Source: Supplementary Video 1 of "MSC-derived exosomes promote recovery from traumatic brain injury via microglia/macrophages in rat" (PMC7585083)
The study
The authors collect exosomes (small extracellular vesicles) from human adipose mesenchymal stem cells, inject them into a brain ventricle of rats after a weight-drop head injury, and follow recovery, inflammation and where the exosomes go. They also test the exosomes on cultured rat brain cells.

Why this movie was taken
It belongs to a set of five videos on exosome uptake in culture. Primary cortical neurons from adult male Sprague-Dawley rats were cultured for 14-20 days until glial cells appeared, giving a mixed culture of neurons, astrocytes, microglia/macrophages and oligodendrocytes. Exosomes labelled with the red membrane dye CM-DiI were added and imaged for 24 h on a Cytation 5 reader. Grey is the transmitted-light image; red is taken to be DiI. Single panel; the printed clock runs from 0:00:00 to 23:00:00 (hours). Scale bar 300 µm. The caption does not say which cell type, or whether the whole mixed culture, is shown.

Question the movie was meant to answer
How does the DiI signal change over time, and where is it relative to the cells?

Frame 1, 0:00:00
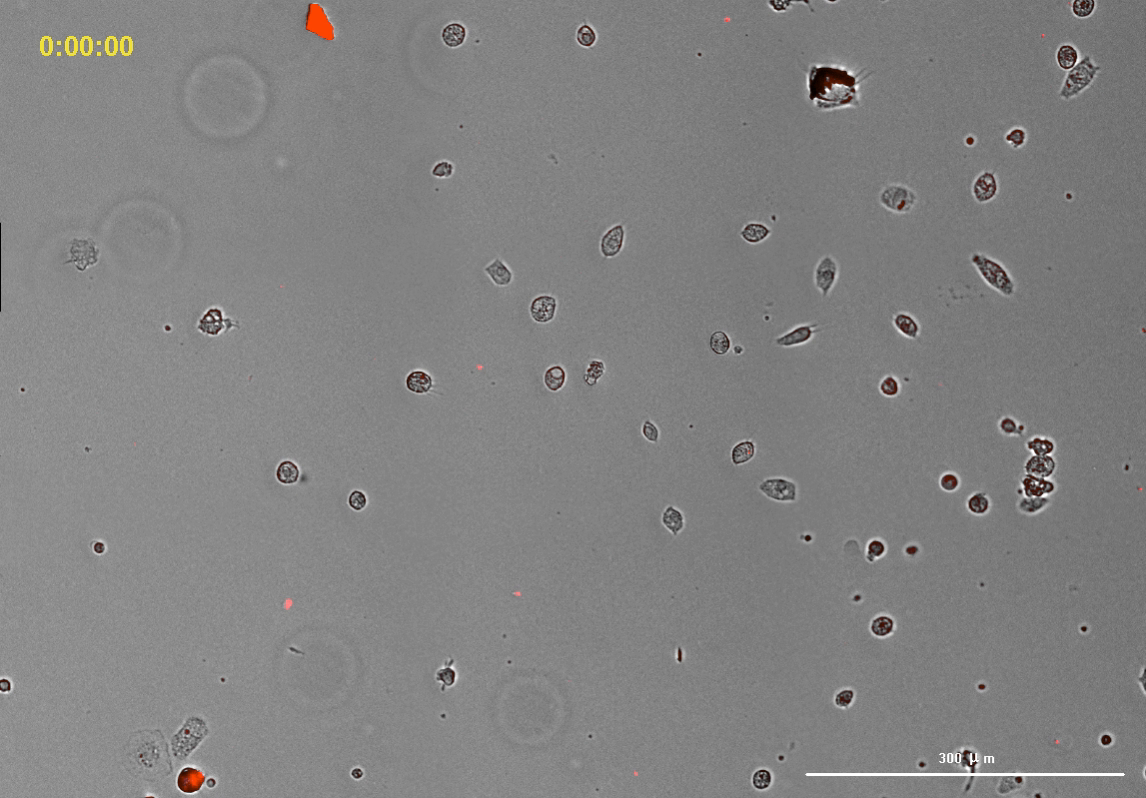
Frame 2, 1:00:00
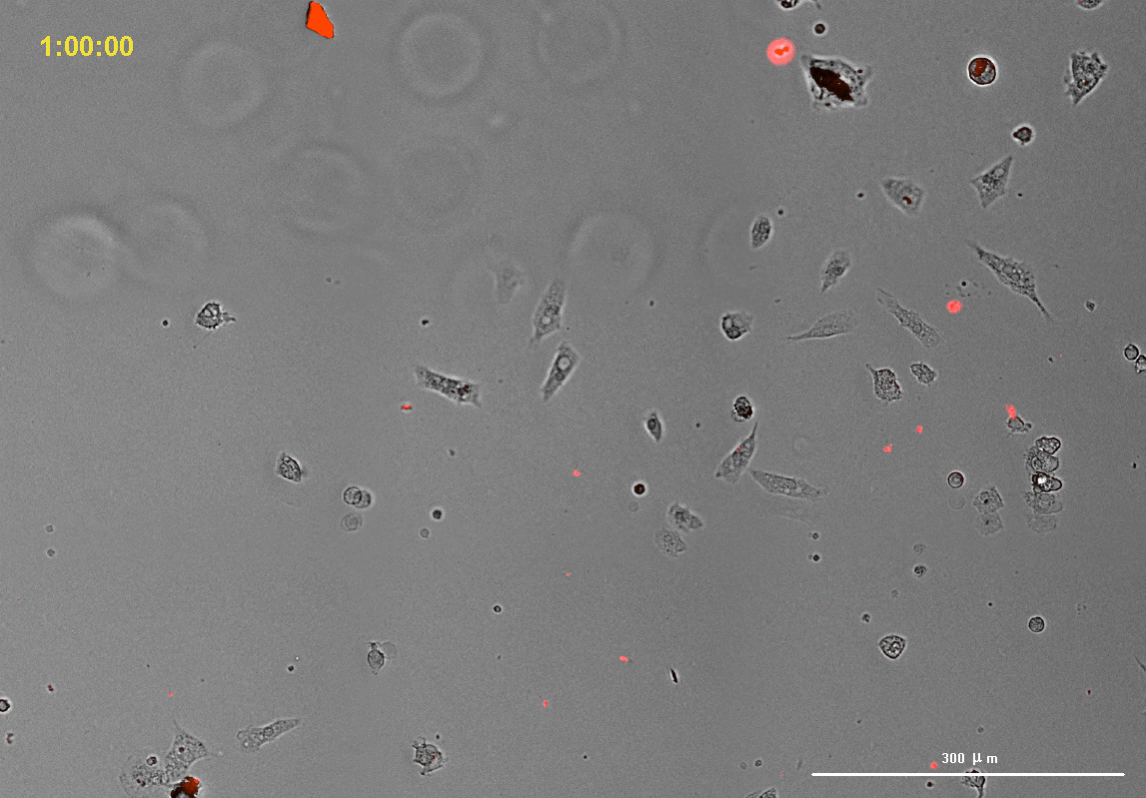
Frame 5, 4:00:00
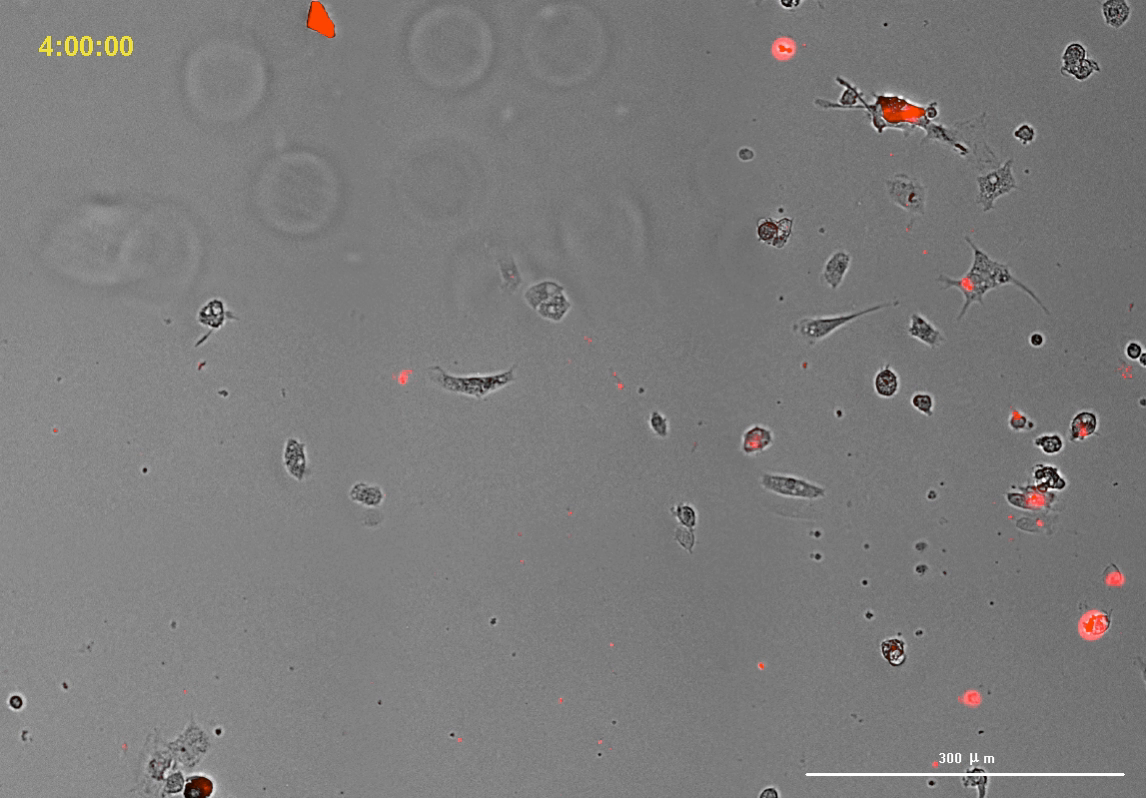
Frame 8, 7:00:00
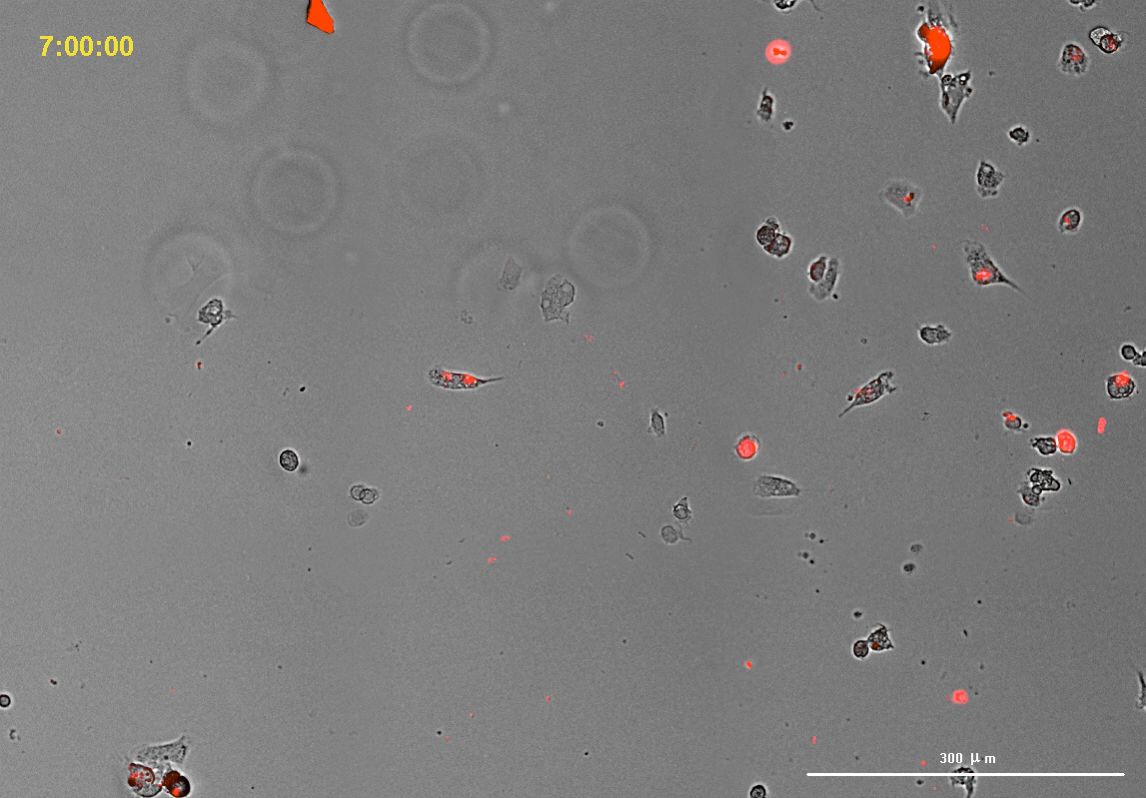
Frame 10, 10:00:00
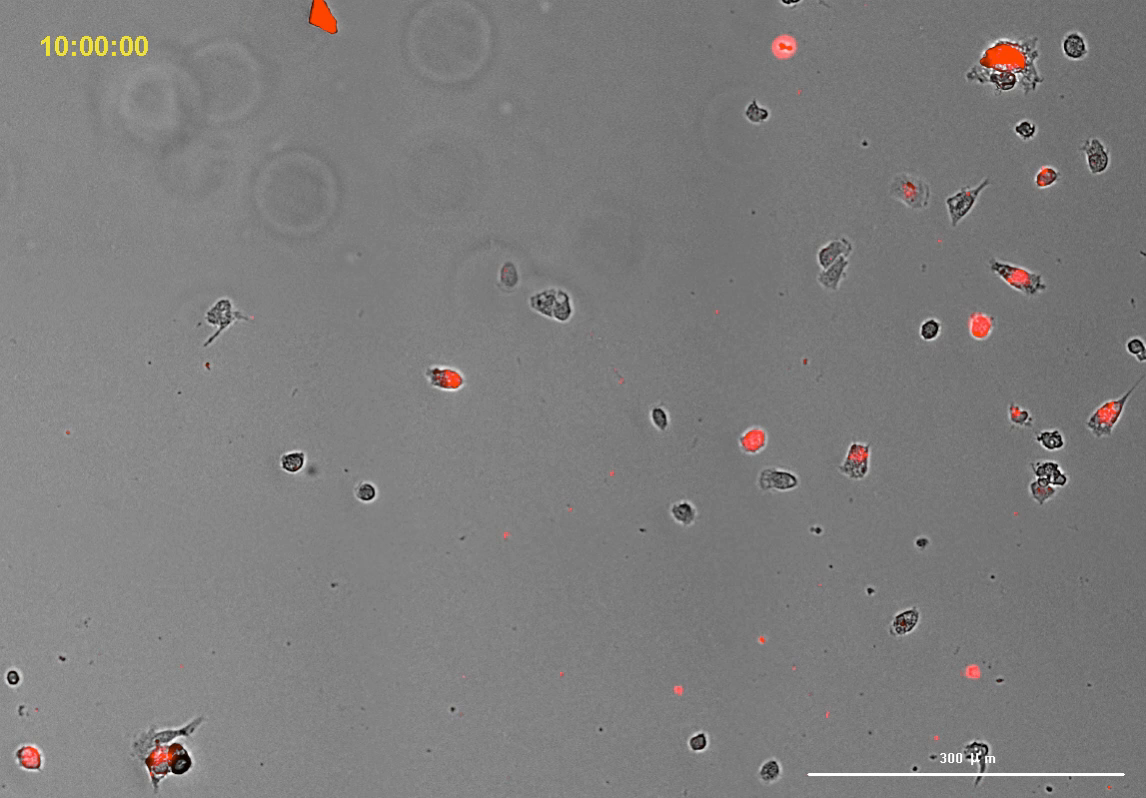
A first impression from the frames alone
A dark, compact inclusion present from the start turns into a larger, bright DiI patch, with no clump seen arriving. Seen: the oval cell holds a small, dark, crescent-like patch from 0 h to about 7 h. At 8-10 h the patch looks clearly brighter and broader, and it stays bright while the cell hardly moves. No free clump is seen touching it before the change; one appears nearby only at 11 h. The large cell's inclusion makes a similar dark-to-bright change between 3 and 4 h, while the stationary labelled disc nearby looks about the same, so a global gain change is unlikely. Established: carbocyanine dyes can self-quench when densely packed and brighten when diluted into membrane. Inference: some of the rise in signal could be stored aggregate loosening or being digested inside the cell, not new uptake. Focus, overlay blending on dark pixels and capture between hourly frames remain possible. If real, brightness would not report the time of uptake.

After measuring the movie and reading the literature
Dark inclusion stays; red particles gather beside it
A dark speck inside one brain-culture cell does not turn into a bright patch of dye: it stays recognisable while separate red particles, first visible at 2 hours, gather next to it, although what makes dye signals grow in cells over later hours remains untested.

The question is whether DiI brightness can rise in a cell without new uptake, because a stored, quenched lump loosens. What cannot be tested comes first: the file has no raw fluorescence, focus stack or fast time-lapse, so cause stays inferred.

Two cells have a dark inclusion from the start. In the oval one, the dark crescent does not turn into the bright patch (0 of 1). It stays recognisable for many hours while separate red spots appear beside it from 2 h and grow in number and area. At a fixed threshold the cell's red rises gradually from 2 h to 10 h and beyond. Small free red particles are close by from 3 h, so "no clump seen arriving" holds only for large ones. The crescent reddens too, from 6 h, when spots touch it. Almost all its pixels then lie within 3 px of a spot, so glare and real labelling cannot be told apart.

The display is a trap. Each pixel shows roughly the larger of the grey and red signals, so weak DiI vanishes on grey and shows on dark objects, including background red at 0 h. This sharpens the apparent onset but does not create the rise, which survives a fixed threshold.

In the large cell the change is real: its opaque mass keeps its area while median red goes from 31 at 2 h to 174 at 4 h and 247 at 5 h. A pink patch sits at its edge at 3 h, and that side brightens first. I prefer local arrival and spread, but one cell at hourly frames cannot exclude dequenching.

Some evidence goes against a pure-uptake account. In 2 of 2 comparison cells that captured a visible clump, signal later rose: one was flat from 3 to 7 h, then more than doubled by 14 h. New uptake, rounding, focus and dequenching all remain possible there.

Repetition is not established. I opened all four other videos. An automatic census found a few brightening links, but none of 10 viewed was a clean repeat, and it missed both known cases, so it cannot show absence.

The paper plots gradual microglial accumulation (Fig. 4F) and DiI in IBA1 cells (Supplementary Fig. 2D); I found no mention of inclusions or quenching. The nearest known result I opened is DiI-vesicle puncta accumulating in microglia (PMC10313565). Lipophilic dyes also transfer from non-vesicle material and self-aggregate, so the particles may not all be exosomes. What is left as new is one unexplained bright mass.

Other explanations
1. Dequenching or digestion of a stored aggregate. Oval cell about 10%: new signal begins as separate spots, not in the dark body. Large cell about 25%: constant area and rising signal fit, the edge patch before the change does not require it, and nothing identifies the mass as DiI. Late rise in 2 of 2 clump-capturing cells keeps this rival open in general.
2. Overlay only. About 5%: the rule is real and inflates apparent area, but the rise survives a fixed threshold.
3. Focus or cell rounding. About 10% for the oval cell as main cause: a single plane cannot exclude light being concentrated as cells contract; the disc is steady but saturated.
4. Gain change. Rejected: floor falls while signal rises.
5. Spill-over of light or video colour from adjacent puncta onto the dark body: probably contributes to its reddening; unresolved because almost all its pixels are within 3 px of pink.

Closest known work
Nearest opened: PMC10313565 (passages): DiI-stained brain vesicles in primary mouse microglia, more puncta per cell by 24 h, unchanged puncta size, sorted to endo-lysosomes. Same: piecemeal accumulation in microglia. Different: stained cells at 6, 24, 48 h, no live movie passage returned and no dark inclusion. What is left: only the single large-cell change, with unknown cause. PMC7585083 (source, opened in passages): gradual rise. PMC5699187 (opened in passages): dye transfer from non-vesicle material. PMC10390660 (opened in passages): dyes self-aggregate; PKH brightness falls at high dose, DiI brightness did not in the tested range. PMC4023042 (not opened, search opening only): DiI is brighter once inserted in membrane.

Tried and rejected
My earlier argument that captured clumps stay flat, and that later rises are display effects, is withdrawn in part: at a fixed threshold the later rise remains. Census of dark bodies: links starting dim jumped in 15 of 476 with pink nearby beforehand and 11 of 5,089 without, but links are not independent, many are wrong, and both known cases were missed, so neither the association nor the absence of repeats counts. Rejected also: global gain change, additive overlay, oval-cell pink areas at 11-13 h (neighbours in window), and a stationary cluster with no dark pixels as control. The bottom-left dark ball was not used: its group rearranges.

